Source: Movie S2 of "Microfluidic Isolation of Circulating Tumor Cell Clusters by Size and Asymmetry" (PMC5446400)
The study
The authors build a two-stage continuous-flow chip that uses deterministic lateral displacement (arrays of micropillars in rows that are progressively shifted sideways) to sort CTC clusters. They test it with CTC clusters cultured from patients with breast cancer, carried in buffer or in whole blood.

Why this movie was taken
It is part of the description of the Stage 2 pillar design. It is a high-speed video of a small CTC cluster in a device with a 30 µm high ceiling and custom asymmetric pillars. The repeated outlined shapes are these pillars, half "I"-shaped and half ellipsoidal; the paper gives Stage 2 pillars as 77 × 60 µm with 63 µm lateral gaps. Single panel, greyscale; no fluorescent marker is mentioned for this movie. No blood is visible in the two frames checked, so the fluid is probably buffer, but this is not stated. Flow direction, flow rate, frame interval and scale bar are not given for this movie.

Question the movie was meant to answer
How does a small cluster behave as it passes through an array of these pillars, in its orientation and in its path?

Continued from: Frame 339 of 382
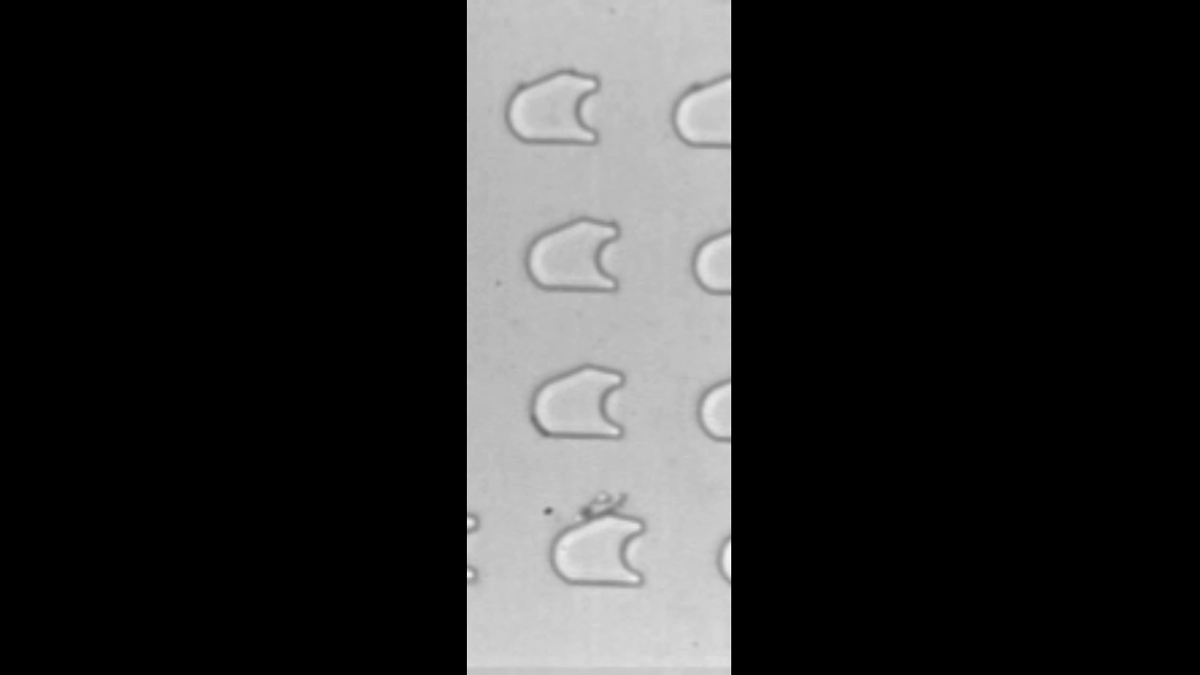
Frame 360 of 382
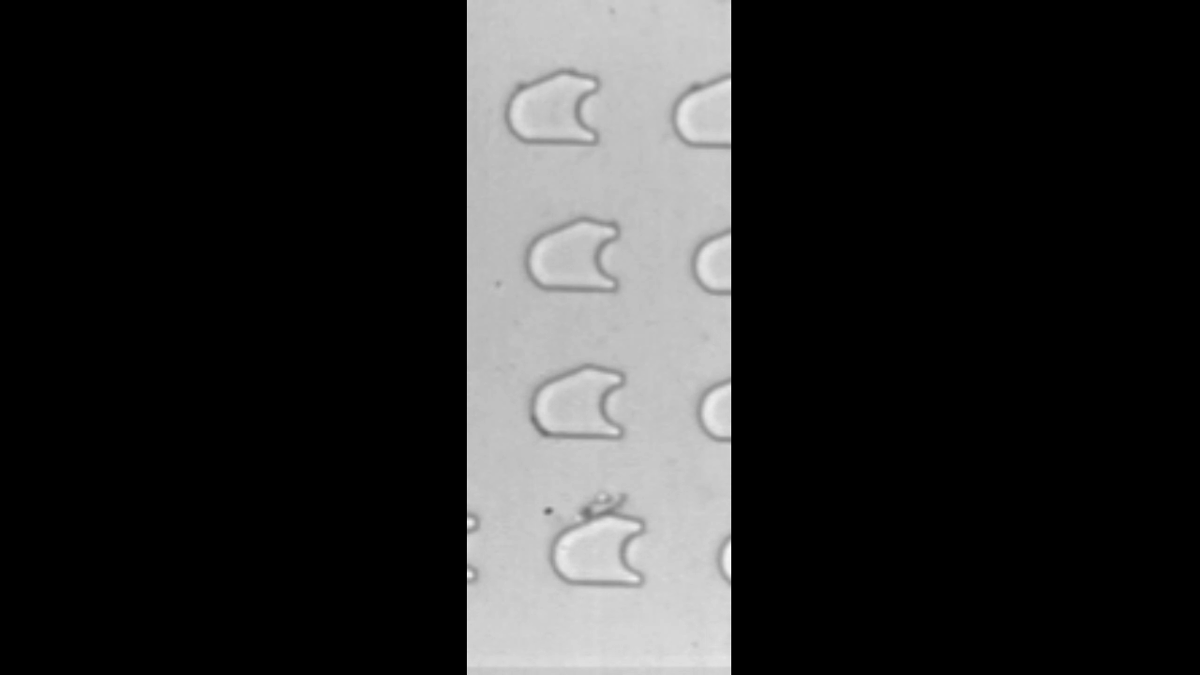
The array is now empty of tumour cells, and the system has not visibly changed. No straggling cell, fragment or second cluster enters the lanes or clings to the tips where the cluster pivoted. A cell that had detached and stayed in slow fluid beside a pillar might have been expected to drift through late, so its absence modestly strengthens the view that the cluster left whole, although pieces below the resolution would be missed.

The material on the fourth pillar keeps its shape and position, so it is firmly lodged and was not visibly remodelled by the cluster's contact. With nothing moving in the fluid, these frames say nothing about whether the flow continues, and they add no further evidence on bumping or on how the cluster behaves downstream.

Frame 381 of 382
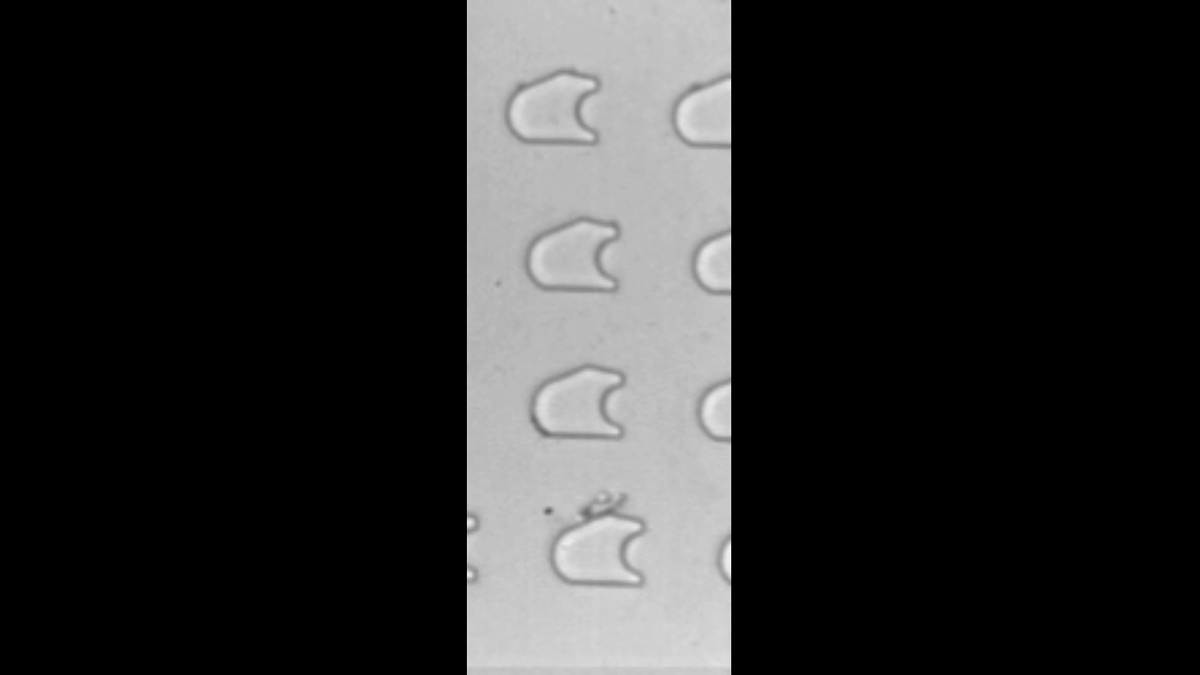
The array stays free of tumour cells to the end of the movie, and the system has not visibly changed. No late cell or fragment emerges from the slow fluid beside the pillars, which slightly strengthens the case that the cluster left whole. The material on the fourth pillar is also unaltered.

The movie therefore closes with one small cluster that aligned, pivoted, folded and rolled through more than one full turn, nearly always in the same sense, yet passed all four visible pillars on the gap side with no visible cell loss. Its rotation probably arose from shear near the walls and brief holds at the pillar tips, with flexible cell–cell junctions letting it bend without breaking. Which junction molecules held it together, whether the cells stayed viable, and whether other clusters follow the same path cannot be judged from this unlabelled single passage.

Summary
CTC clusters are tumour cells travelling together, held by cell–cell junctions. In deterministic lateral displacement, a pillar bumps a cluster sideways if the cluster's centre stays beyond the streamline that would carry it to the other side. The cluster, about ten visible bodies and roughly 75 by 40 µm, enters broadside by frames 20–47. It turns lengthwise through the first gap by frame 79, briefly swings back (frame 92), then bends around the second pillar's tip (frames 109–129). Its front catches on the downstream tip and the rear swings past in a tumble (by frame 150). It slips past the third pillar by frame 188, meets the fourth near lodged material (frame 215), and folds around its tip (frame 229), back in its first-pillar pose after one full turn. It clears this pillar by frame 259, and turning fades as it leaves (frames 276–301). Shear and brief holds at tips probably drove rotation, while flexible contacts let the cluster bend. No cell loss is visible, and the array stays empty afterwards.

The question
The movie answers this well for one cluster. For orientation, it has no stable alignment: it rolls in one sense through about one and a third turns over four rows (frames 20–276), with a single reversal of about 25° (frames 79–92). For path, it passed all four visible pillars on the gap side, which is bumping without a zigzag. Beside each pillar its centre lay about 14–16 µm from the line of the tips, so it shifted about 37 µm, matching the pillars' 38 µm offset. It then drifted back behind the fourth pillar, where no further row appears at the regular spacing.

In the paper's companion movie with round pillars and the same ceiling (Movie S3), another cluster mostly rocked back and forth, with little net turning, and zigzagged toward the waste side. Two clusters in asymmetric pillars (Movie S5) are described as rotated and bumped. This supports rotation as the reason the pillars deflect a narrow cluster; elsewhere, I-shaped posts rotate non-spherical cells and raise their effective size (PMC4785430). The clusters differ, however, and lodged material may have affected one turn here, so neither the cause nor a critical size is proved.

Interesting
First, the two cell rows bend and spread at tips yet keep their neighbours (frames 109, 229, 243), suggesting junctions that act as flexible hinges. I am fairly confident about cohesion, less about bending, since rolling can mimic it. Label membranes and E-cadherin, image in three dimensions, and compare with calcium chelation or cadherin blocking.

Second, a held cell looked elongated at the second pillar's downstream tip, then shortened (frame 150), which could mean elastic recovery under tension. Confidence is low because cells overlap. Faster imaging of membrane-labelled cells, with and without actin or myosin inhibition, plus viability staining afterwards, would test this.

Third, one body is persistently larger, with a bright disc about 14 µm across against roughly 8–10 µm for its neighbours (frames 92, 188, 276). It could be a polyploid, mitotic or dying cell, or several overlapping cells. I am confident it persists, but not what it is. DNA, phospho-histone H3 and viability staining of recovered clusters would distinguish these.

